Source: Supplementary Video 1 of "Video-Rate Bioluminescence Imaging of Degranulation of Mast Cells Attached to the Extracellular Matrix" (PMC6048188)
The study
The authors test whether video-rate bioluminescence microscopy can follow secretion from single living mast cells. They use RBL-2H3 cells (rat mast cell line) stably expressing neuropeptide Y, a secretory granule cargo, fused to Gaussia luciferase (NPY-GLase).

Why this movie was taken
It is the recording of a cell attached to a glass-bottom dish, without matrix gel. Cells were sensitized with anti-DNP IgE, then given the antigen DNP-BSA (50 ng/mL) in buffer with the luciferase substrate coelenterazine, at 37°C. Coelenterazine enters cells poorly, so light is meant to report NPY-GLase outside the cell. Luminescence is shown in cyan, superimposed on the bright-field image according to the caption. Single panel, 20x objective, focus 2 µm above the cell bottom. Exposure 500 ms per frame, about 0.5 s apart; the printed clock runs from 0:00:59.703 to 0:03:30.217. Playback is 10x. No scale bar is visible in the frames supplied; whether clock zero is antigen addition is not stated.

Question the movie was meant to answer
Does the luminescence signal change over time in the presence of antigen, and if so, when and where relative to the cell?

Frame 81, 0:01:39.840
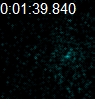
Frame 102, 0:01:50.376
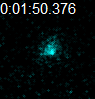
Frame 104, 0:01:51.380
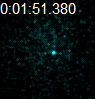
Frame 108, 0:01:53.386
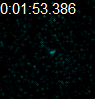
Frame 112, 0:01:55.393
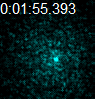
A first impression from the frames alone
Plume direction differs by site and points outward, so it may map where on the cell each granule opened. The second, fourth and eighth clouds spread toward one side, the seventh toward another, and the first toward the side nearest its own site, in each case mainly away from the patch. The third and sixth are more even. In the second and seventh pulses the compact residual spot lies toward the cell side of the early core or cloud. Directions that differ between sites argue against bulk flow or a tilted optical axis as the single cause. The inference is that the cell body or the narrow cell-glass gap hinders diffusion, making plume anisotropy a readout of edge versus upper-surface release in an otherwise flat image.

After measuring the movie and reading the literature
Secreted clouds lean away from one cell
In one mast cell on glass, three of three measurable bursts near the cell margin sent their glowing cargo outward rather than over the cell, which fits the cell body getting in the way of diffusion; this was much weaker in the one gel cell and does not show whether the granule opened on the top, side or underside.

What cannot be settled comes first. There is one cell on glass, its height is unknown, and the one gel cell does not repeat the strong effect. The cause is therefore inferred.

When this cell opens a granule, a compact spot stays at the site while a cloud of luciferase spreads. The first reader said the cloud leans away from the cell, differently at different sites. Six of eight pulses could be measured; one overlaps its neighbour and one is too faint. All six lean outward in the first exposure, cosines 0.77-1.00 against the outline normal. The three near the margin shift by about 0.7 of the cloud width, from about 4 to 7-9 px in half a second. The three deeper ones shift by 0.1-0.35 in the first two exposures. An isotropic cloud gives no such bias.

Further tests split the result. Moving the outline by a plausible error leaves the three edge pulses outward, but not reliably the interior ones. Using the resting patch centre instead of the outline, or the motion of the cloud centre instead of the spot, still gives outward in six of six for the first step. Between the second and third exposures, however, the three interior clouds move back inward while the two testable edge clouds go on outward. So the firm statement is narrow: three of three edge pulses, at two sites of one cell. Site directions nearly cancel, so flow, drift or tilted optics cannot be the sole cause.

The likely cause is simple: the cell is in the way. Random walks around an impermeable cell of this shape give outward shifts at the margin and small ones inside. The same model limits the bolder claim. Release from top, side or underside all lean outward, so direction mainly reports the nearest edge, which the spot already shows. The upper-left site shifts more than modelled top release, closer to side or underside release, but height was assumed. No pulse can be assigned to a surface.

On gel, 8 of 12 pulses lean outward, mean cosine 0.42, p=0.02, but the three near-edge ones reach only -0.02, 0.24 and 0.26 of cloud width.

The paper shows these clouds in Fig 4 and says cargo diffuses outside from different areas, without analysing direction. A HeLa paper by the same method reports site-specific release diffusing outside the cell, and infers underside release from focus. What is left as new is the measured lean in one cell, and the physics is expected: a real, modest finding.

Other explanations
1. Flow, drift or tilted optics as sole cause: excluded within this movie; site directions nearly cancel (resultant 0.27), and the resting patch stays in place. <3%.

2. Clipping, cropping or fit bias: saturated pixels left out, null unbiased. <5%.

3. Residual spot displaced from the true opening: cloud-centre motion, which does not use the spot, is still outward 6 of 6 for exposures 1-2. It can add a constant offset. About 5%.

4. Several granules opening in sequence toward the margin: possible in the crowded f110-118 run, less likely for isolated f102 and f232, where the first peak lies within 2-3 px of the residual. About 8%.

5. Misregistered outline producing the alignment: cannot explain f102, f115 or f232; could explain the interior alignments, though the patch-centre test does not use the outline.

6. Jet-like expulsion from the granule: not tested. About 4%.

7. Peculiarity of this one cell's shape or surroundings: not excluded; gel result is weak. About 15% that the strong effect does not generalise (overlaps the above).

Underside release escaping at the nearest edge is a subtype of the favoured explanation: about 35% for at least one edge site.

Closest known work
Nearest, opened in passages: PMC3182179 (figures and videos not seen). Same method, HeLa cells: GLase released at specific sites and 'rapidly diffused to the outside of the cell'; MMP2-GLase spots last a few seconds, lie at the leading edge and focus within about 1 um of the glass, so underside release was inferred. New here: the measured direction and size of the plume shift and their relation to distance from the edge, in one cell.

PMC4414419 (opened, passages): model of cytokine escape from a narrow cell-cell cleft; same idea that geometry shapes spread, no single-event imaging.

PMC5525284 (search opening only): TIRF model of membrane-cargo lateral diffusion.

Searches 16-18, 22-23, 27-31 found no plume-direction measurement in mast cells; they cover open-licence titles and abstracts only.

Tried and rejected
- Isotropic null through the same fit: no bias.
- Outline jitter: edge pulses hold, interior ones do not reliably.
- Outline-free and spot-free versions: first-step results hold; the later inward motion of interior clouds goes against continued outward drift there.
- f117 and f265 dropped as unmeasurable.
- Video 2: first run stopped at f160; an earlier rerun placed f197 and f123 sites differently, which shows site choice matters; the run in a check covers 12 pulses, and f273, overlapped by neighbours, is in a check only.
- First simulation used coarse averages; repeated in finer windows.

